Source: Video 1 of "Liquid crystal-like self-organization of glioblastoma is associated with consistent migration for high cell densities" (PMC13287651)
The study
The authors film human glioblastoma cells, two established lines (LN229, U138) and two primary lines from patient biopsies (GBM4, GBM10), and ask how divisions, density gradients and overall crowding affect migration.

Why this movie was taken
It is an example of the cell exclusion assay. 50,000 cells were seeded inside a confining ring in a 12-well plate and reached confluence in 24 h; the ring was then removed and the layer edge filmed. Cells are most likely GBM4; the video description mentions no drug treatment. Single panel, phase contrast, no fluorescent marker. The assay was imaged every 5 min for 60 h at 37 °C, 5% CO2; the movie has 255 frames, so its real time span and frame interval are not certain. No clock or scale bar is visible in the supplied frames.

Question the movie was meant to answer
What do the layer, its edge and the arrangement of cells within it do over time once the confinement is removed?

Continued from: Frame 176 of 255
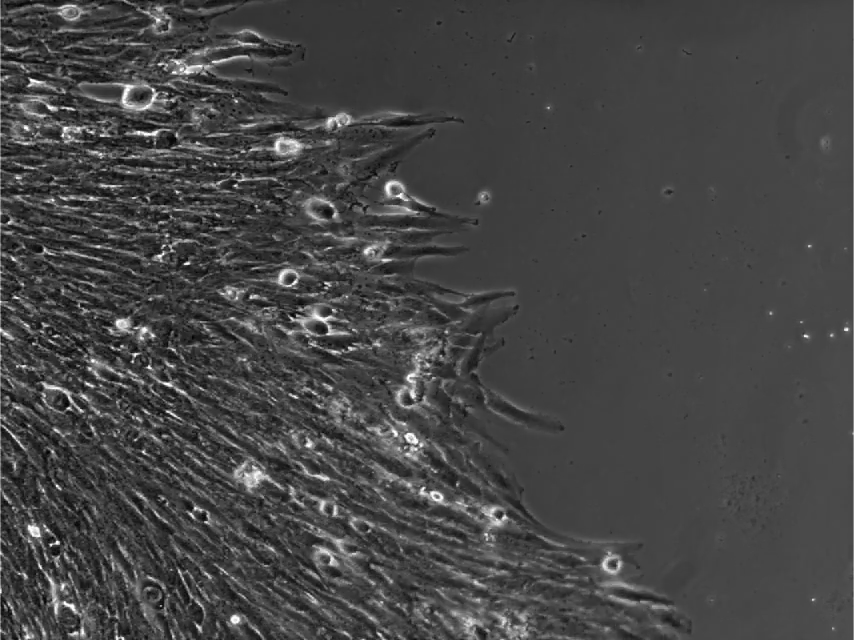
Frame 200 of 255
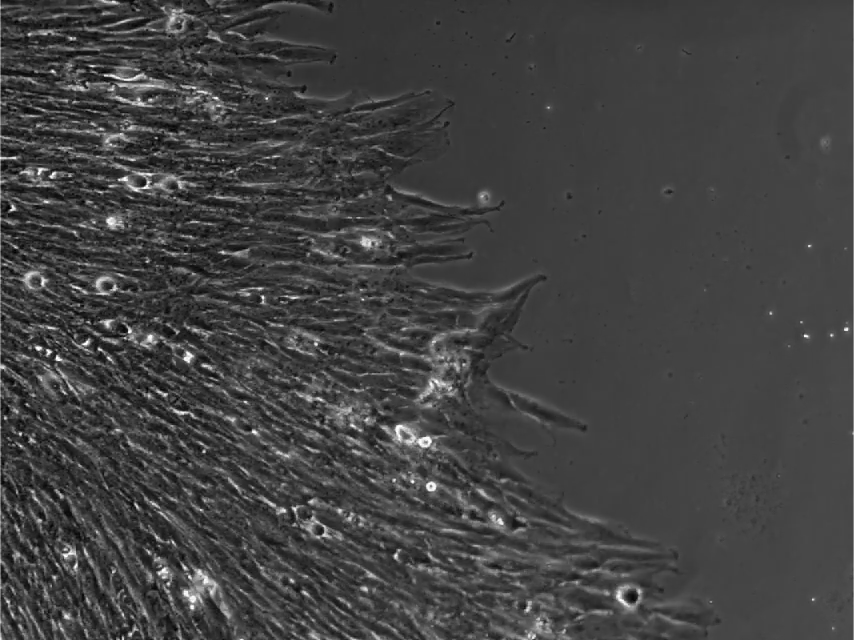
The front keeps advancing as division returns cells to it. At the lower corner, a cluster of edge cells rounds up one after another; at least two pinch into clear doublets, the others break into short bright rows, and all flatten within a few frames. The fingers there then reach farther, while another cell has just rounded. Behind the upper-middle fingers, a cell rounds, becomes a clear doublet and blends in, strong evidence of cytokinesis. A rounded cell beside the large clump likewise gives way to a pair that blends in.

The deepened bay partly refills: the tailed ball itself pinches into a doublet and respreads within about two frames, and a long process now skirts it, reaching a particle on the bare substrate. Above it, separate fingers have merged into a fan-shaped sheet without extending their farthest tip, probably by lateral spreading. The middle leaders sharpen and advance, and the large clump moves outward with them. The nearby small bright bodies barely move, so forward flow remains uneven.

The tapered space in the upper streams closes soon after its adjoining cell loses its rounded outline, which supports a temporary footprint. Stream directions persist.

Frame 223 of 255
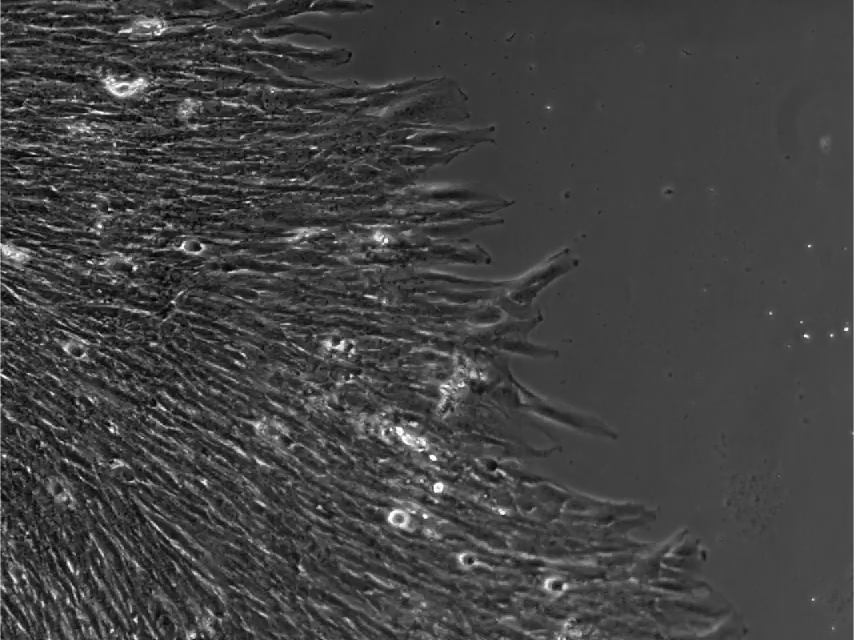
The front advances along most of its length while division continues just behind it. The middle leaders have separated into distinct outward processes; a cell at their base rounds and blends back within a few frames while the longest tip keeps advancing. The lower corner cell that had rounded flattens quickly, and its group gains ground behind branched processes. The fan-shaped sheet, which had mainly spread sideways, now sends a narrow tip outward. Below it, the particle at an upper-middle tip disappears as cells extend past, so it has probably been covered, picked up or dislodged.

Behind these leaders, the large clump moves outward, but the small bright bodies below it barely shift, so flow remains uneven.

Where the streams meet, a few cells still lie steeply across their neighbours. The mean direction nevertheless turns smoothly from the upper to the oblique streams, so this is better read as a fan-like bend with a few misfit cells than as a true orientational defect. In the upper streams most rounded cells blend back, but one bright, irregular body persists, making ordinary mitosis unlikely; a dying or vacuolated cell is possible.

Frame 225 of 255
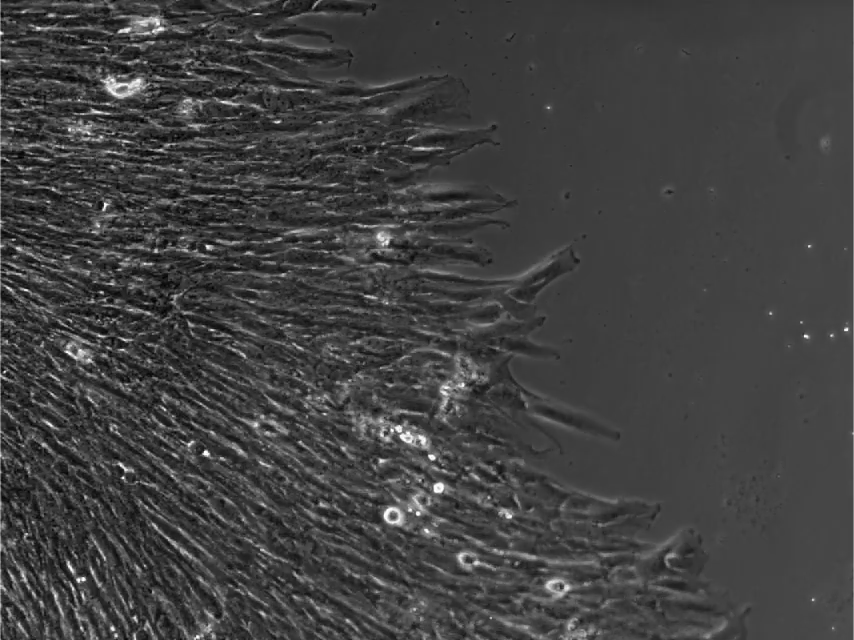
Several interior cells finish rounding and rejoin their streams while others begin, so division keeps turning over in the crowded layer even as the front barely advances. Just above the convergence zone, a rounded cell gives way to a small, elongated bright cluster and then blends in. Its neighbour changes from a haloed dark body into what looks like a close pair, then also disappears; both fit cytokinesis and rapid respreading. A paired bright body farther toward the middle edge flattens sooner. Meanwhile, two dark, bright-edged bodies appear one after the other in the deep oblique streams, probably cells newly rounding for mitosis.

Around them the streams keep their directions, and the steeply crossing cells stay at the junction, so this orientational mismatch outlasts the divisions beside it. Near the lower edge, the brightest ringed cell stays round and two other rounded cells also persist; delayed mitosis, death or loose attachment remains possible. The leaders make only slight gains, and a lower corner tip rounds off, as expected if a thin protrusion has partly withdrawn.

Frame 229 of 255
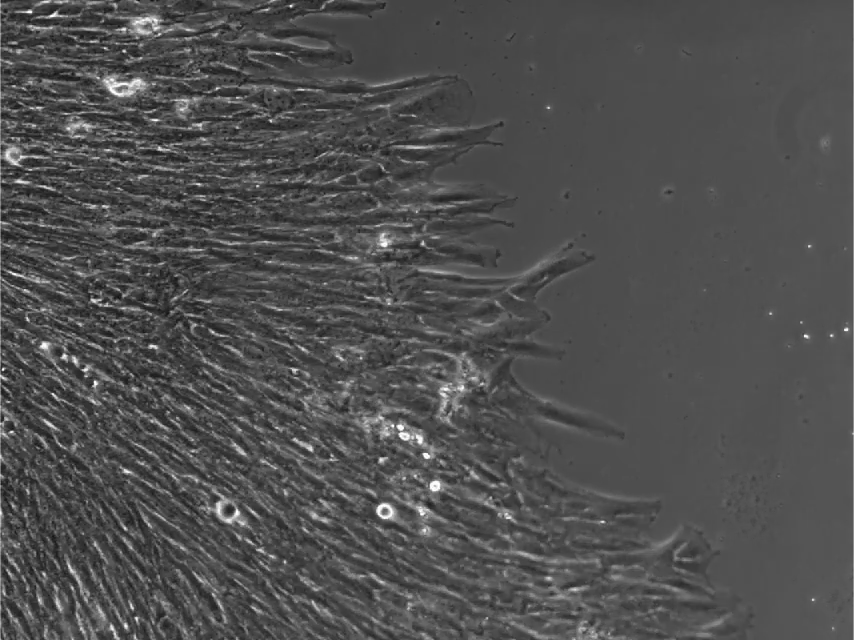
Cells near the lower edge complete their divisions while others enter mitosis, so individual leaders and followers keep cycling through a rounded state without disturbing the streams. Of the three rounded cells I described there as persistent, two now resolve: one breaks into a short row of bright bodies and vanishes, the other widens into a pair before flattening, so both were probably late in mitosis rather than delayed or dying. Only the brightest ringed cell remains, drifting slightly back from the front, which keeps death or loose attachment likely for it.

Deep in the oblique streams, a spindle swells into an oval with long tails along the stream and then rounds as the tails shorten, as expected when mitotic tension rises and adhesions dissolve. A nearby dark body becomes a row of bright spots roughly along the stream, then blends in. Neighbour alignment may thus orient division, which would help preserve the streams.

At the front, the upper-middle leader extends most and its tip forks; other gains are small.

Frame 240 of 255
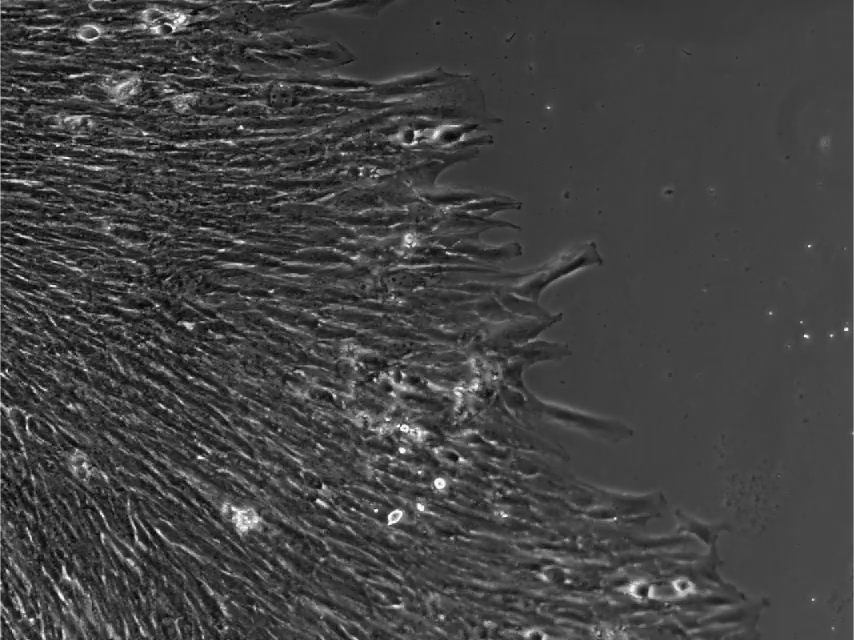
Cell death again appears alongside division. The brightest ringed cell near the lower edge, round for about ten frames after gathering up from a spindle, breaks into blebs within about two frames, then condenses into a small, angular refractile body without respreading. This fits apoptosis far better than ordinary mitosis. Deep in the oblique streams, the spindle seen rounding earlier stays round for more than ten frames, two to three times longer than dividing cells in this layer, and then becomes a lobed bright cluster. Delayed mitosis is likely; whether it is now dividing late or dying is unresolved.

Most other cells cycle normally. Two behind the lower front break into bright rows roughly along their streams and disappear, again fitting stream-aligned division. Two lower-corner cells round and flatten, one of them through a clear doublet, before an adjacent pair appears there. Another rounded pair now occupies an upper finger, whose pointed tip has drawn back.

Behind the longest upper-middle leader, the tissue catches up: the clump and neighbouring tips shift outward while this leader gains little and narrows into a stalk, probably under tension.

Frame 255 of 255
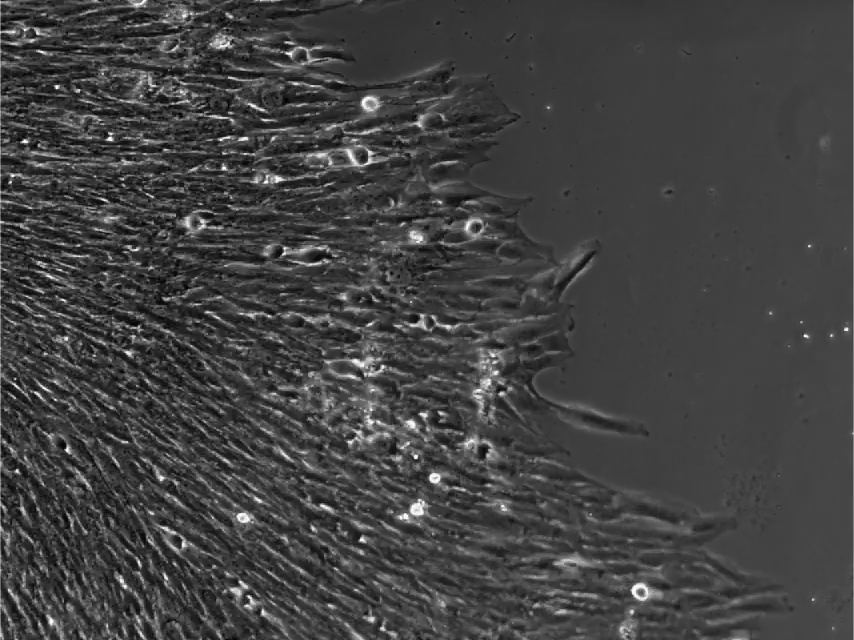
Cell rounding picks up again just behind the upper and upper-middle front, while the front itself fills in without releasing a single cell. The rounded pair in the upper finger breaks into lobes and flattens within about seven frames, and the fan-shaped sheet there then pushes its tip outward, so this rounding again cost little ground. More cells are then round there at once than for the last fifty frames or so, most probably in mitosis, though no more than during the earlier peak around frames 171 to 180; easing crowding may favour this, but chance clustering is possible.

The lobed cell deep in the oblique streams shrinks steadily, with small fragments beside it, to a compact bright body without respreading, so it most likely died, perhaps after a failed, prolonged mitosis; death and slippage are the two known fates of cells held in mitosis (PMC7429963). A nearby deep cell instead rounds and flattens within a few frames. At the lower corner, one rounded cell breaks up and blends in, whereas a ball beside it stays visible.

The longest upper-middle leader stalls as a thin stalk while tissue behind it closes up. In the upper streams most tissue now moves outward and few lanes still run inward. The middle spindle and lower corner still advance, and the streams keep their directions to the end.

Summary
Glioblastoma cells, most likely GBM4 though U138 is not excluded, leave the confluent layer as connected spindle streams. Leaders probably advance by actin-driven protrusion, adhesion and rear contraction, while neighbour alignment sets the axis of the cells behind. Times are frame numbers because the interval is uncertain.

At frame 1 the edge keeps most of the ring's smooth arc, and interior bundles are already aligned apart from a mixed zone between them. By frame 33 outward-pointing cells advance and cells along the old wall lag, while tissue just behind the lower edge moves away from the edge and deeper bundles move toward it. By frame 65 the lagging edge also protrudes and the mixed zone has aligned. The layer gains only about 7% in area by then, but about 60% by frame 248. Opposed lanes recur, clearly around frames 97–124, while outward flow comes to dominate. Multicellular fingers form by frame 117 and lengthen through frame 223. Cells round and divide throughout, most often around frames 161–190, including leaders. At least four or five rounded cells break up and condense without respreading, from about frame 158 on. By frame 255 the upper bays have partly filled and no cell has clearly detached.

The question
The movie answers this clearly in description but only partly in mechanism. Once confinement is removed, the layer expands onto bare substrate without opening lasting gaps, slowly at first and then faster. Its edge changes from a smooth arc (frame 1) to pointed protrusions (frame 81), then multicellular fingers (frames 123 and 223) that partly merge (frame 255). Inside, local alignment rises and long streams bend smoothly from the upper to the lower front. Cells share an axis but not a direction, and neighbouring lanes can move in opposite senses, which is a sign of self-organization. Three other exclusion layers from the same study show no comparable lasting rise in alignment, so expansion alone does not produce it. Cells near the upper front look flatter and less crowded late on, while deeper streams stay packed, suggesting a density gradient, but density was not measured. The movie cannot show whether density, division or alignment drives the advance.

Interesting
1. Leaders round, divide and respread without lasting loss of ground: one pinches into a clear doublet at frame 156 and its outer daughter soon reaches farther, although other roundings opened a bay (frames 172–176) that later partly refilled. Leadership may be shared by the group. I am confident of the division, less of what it does for advance. Nuclear and membrane reporters, with leader tracking during mitotic arrest, would test this.

2. Neighbouring streams move in opposite directions behind an advancing edge (frames 1–33 and 97–124). Spindle cells that align without agreeing on a direction could do this; early recoil of the rim is an alternative. I am fairly confident of the movement, less of its cause. Tracking labelled nuclei and measuring traction across two opposed lanes would separate them.

3. Dividing cells stay round for about three to six frames, whereas several that die stay round for ten or more and then bleb (for example frames 148–162 and 220–232). If 255 frames span 60 h, normal rounding lasts roughly an hour, as expected for mitosis. Death after a stalled mitosis is likely but unproven. Chromosome and caspase reporters would test it, and local density maps would show whether crowding raises the risk.

